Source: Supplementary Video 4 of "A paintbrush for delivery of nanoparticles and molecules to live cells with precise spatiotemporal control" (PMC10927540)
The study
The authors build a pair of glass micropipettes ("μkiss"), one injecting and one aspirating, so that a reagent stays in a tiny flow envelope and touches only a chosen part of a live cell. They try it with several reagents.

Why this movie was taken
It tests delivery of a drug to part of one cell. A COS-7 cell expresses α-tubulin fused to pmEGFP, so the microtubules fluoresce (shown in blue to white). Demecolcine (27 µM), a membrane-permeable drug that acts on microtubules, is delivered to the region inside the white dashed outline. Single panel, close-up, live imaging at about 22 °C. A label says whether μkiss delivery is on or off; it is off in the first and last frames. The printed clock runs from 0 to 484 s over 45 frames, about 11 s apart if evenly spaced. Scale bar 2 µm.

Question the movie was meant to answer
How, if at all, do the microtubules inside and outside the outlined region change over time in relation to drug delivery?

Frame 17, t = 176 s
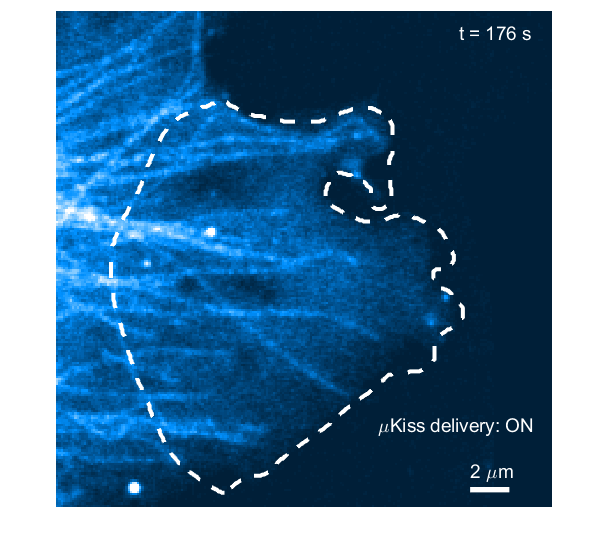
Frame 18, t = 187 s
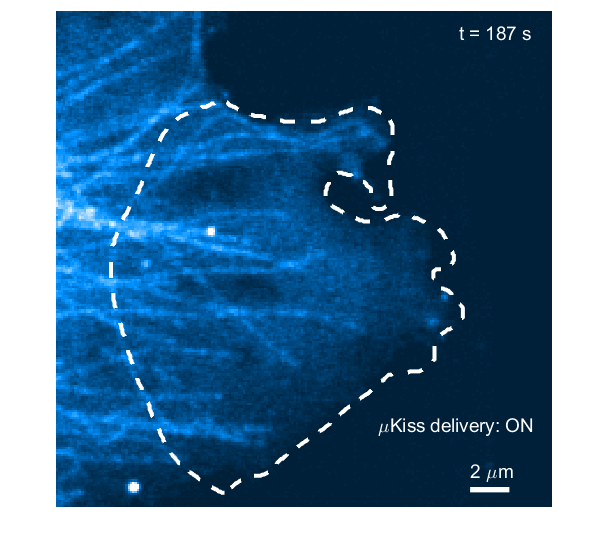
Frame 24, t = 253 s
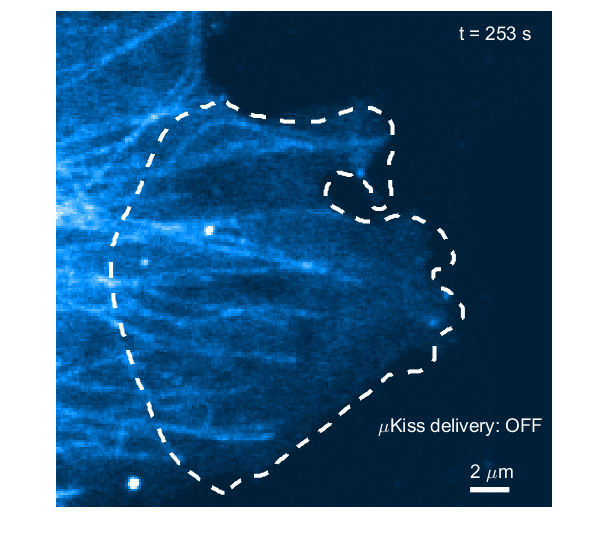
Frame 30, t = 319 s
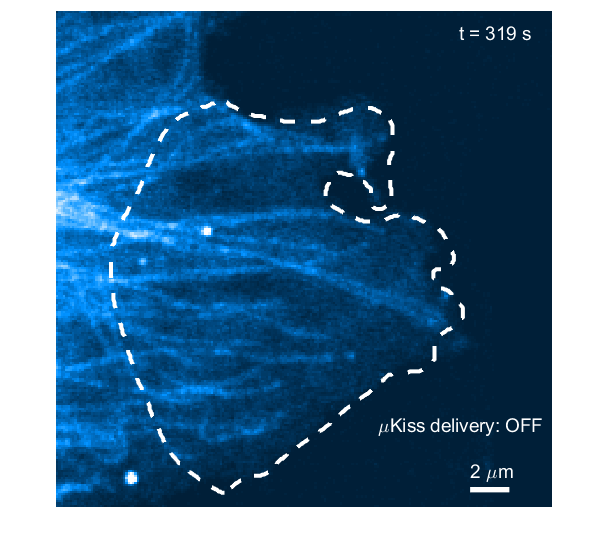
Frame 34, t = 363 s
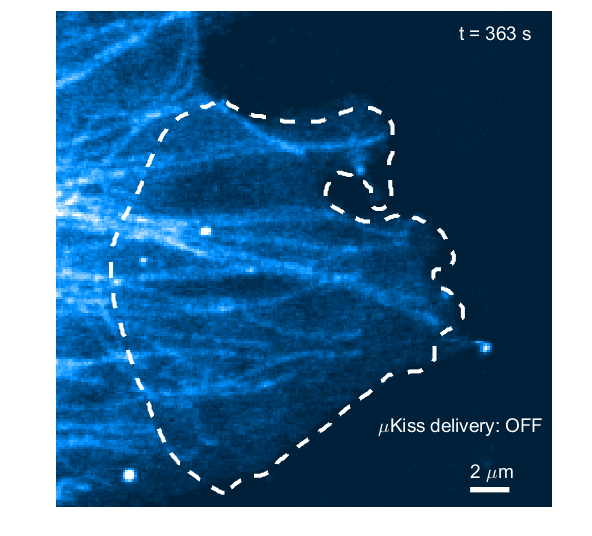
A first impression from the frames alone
A short bright microtubule segment stays at nearly the same place through loss and regrowth. Seen: from about 165 s a brighter stretch about 1-2 µm long lies on the remnant of the old central path. It is still there at 220-253 s, when the filament beyond it has shortened and the diverging filament is gone. From 363 to 484 s a compact bright stretch sits at almost the same spot, with one strand running back to the base and another curving out toward the notch between the outer lobes. The notes treat the old track as mostly replaced and do not mention this site. Known from other work: overlap, crosslinking, stabilised lattice and repaired lattice can each favour local survival or rescue. Inference: this could be a surviving stub or crossover that resists demecolcine and acts as a rescue site or template for regrowth. Continuity between 253 and 363 s is the weak point, because the stretch is faint then. Two separate overlaps at one place could look the same.

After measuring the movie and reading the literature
Bright microtubule spot is two overlaps, not survivor
In one cell lobe briefly dosed with a microtubule-dissolving drug, a bright spot appears twice at nearly the same place but fades for about 90 seconds in between, so it is best read as two separate filament overlaps, although two of the five regrowing filaments traced by the authors set out from there.

The tests that would prove a drug-resistant segment (a growing-tip marker, photobleaching, lattice staining, the other recorded cells) cannot be run here, and two that could be run went against it. The bright stretch is not continuous, and none of the five retractions traced by the authors ends at the site (0 of 5). What follows concerns one site in one cell.

When demecolcine reaches the lobe, most microtubules withdraw; after it stops, they regrow. A bright stretch on the old central path is the strongest masked ridge in frames 18-24 and again in frames 34-45. The positions differ by about 12 px, half of it local drift. About 7% of random points on early filaments would match as well, so the coincidence is only suggestive.

In its first appearance the bright peak slides about 1 um with the crossing of a diverging filament. It dims as the old filament's end retreats at frames 25-26, and stays unremarkable for about 90 s. It then brightens within one 11 s step. Strands resolved on either side meet there. I read this as two overlap episodes. The reading is imperfect: total signal rises about 60%, which simple merging of two strands would not give, and the late stretch is 1.9 times one flank but 1.3 times the other. Similar brightening occurs elsewhere in the lobe (12 patches), which makes it ordinary regrowth behaviour.

A weaker idea survives. Filament signal at the site exceeds two filament-free boxes in every frame from 9 to 34, though not the pooled boxes in ten frames. One filament end stops about 30 px past the site, and two filaments extend from it. Supplementary Fig. S20d, mapped onto the movie, starts two of its five recovery paths there; the chance of that is about 3%, judged after the fact. The authors plot this without comment. Yet in Fig. S20a the red path runs straight past the site.

Local rescue would fit known behaviour of stabilised lattice and CLASP, but so would filaments funnelled past the dark oval beside the site. Cause and mechanism are untested. No other movie opened shows microtubules, and the benign control is three stills. Scale bars disagree between movie and figures, so lengths are provisional.

Verdict: a recurring overlap at a place where two of five traced regrowths begin. What is new beyond the paper's own plot is small.

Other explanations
1. Drug-resistant segment, rescue site or template (about 10%). For: 2 of 5 author recovery paths start at the site; one untraced filament end stops about 30 px (1.5 um) past it. Against: 0 of 5 author retraction paths ends there; mapped to the movie, red passes the site at about (226,316) and ends at (112,311), and the other four end 33-83 px or more away; the bright stretch moves early and is lost for about 90 s; 2 of 5 starts on visible ridges has a chance probability of about 0.03, chosen after seeing the figure.
2. Geometric funnel (about 15% as the sole reason; may also contribute to the best explanation). For: a dark oval persists just above the site. Against: untested, no second channel.
3. Focus change or display scaling (about 3%). For: the left flank also rises at f34. Against: the right strand falls and sharpness is steady.
4. Fluorescent debris (about 2%). Against: elongated, moves in f14-19, dims in f26-32, unlike the compact spots.

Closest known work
PMC10927540 (opened): nearest; the same movie, with two of five plotted recovery paths starting at this site. Left as new: only that the site is where bright overlaps occurred before and after.
PMC6035287 (opened, passages): nearest independent paper; CLASPs stimulate rescues and counteract colchicine-induced catastrophes. Same: resistance to a drug of this class. Differs: no fixed overlap site.
PMC3260198 (opened, passages; abstract used): stabilised islands in the lattice promote rescue in vitro. Same: regrowth from local lattice patches. Differs: purified, engineered, no drug.
PMC7280784 (opened, passages): CLASP promotes lattice repair; new islands can promote rescue. Differs: in vitro damage.
PMC13229199 (abstract only): repaired GTP islands promote rescue after spastin damage.
PMC6533735 (abstract only): obliquely meeting microtubules rotate into alignment in yeast spindles; same geometry, different setting.

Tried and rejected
Continuous bright segment: rejected. Simple two-strand merging at constant signal: rejected, total rises about 60%. Authors' retractions stopping at the site: tested, 0 of 5. Uniqueness of the f34 brightening: tested, not unique. Focus as the cause: unlikely. First coincidence test counted the dashed outline as peaks, repeated masked. Null boxes: 2 of 5 are clean; the 'outside cell' box overlaps the printed label area and was excluded from the pooled value. Tracking failed in checks, done in a check. Tip values on the descending path after f29 and the ascending path after f33 discarded, paths no longer fit. Literature searches found no direct match in the open subset.
Could not be run: kymograph on raw data, EB3, photobleaching, staining, the other four recorded cells.

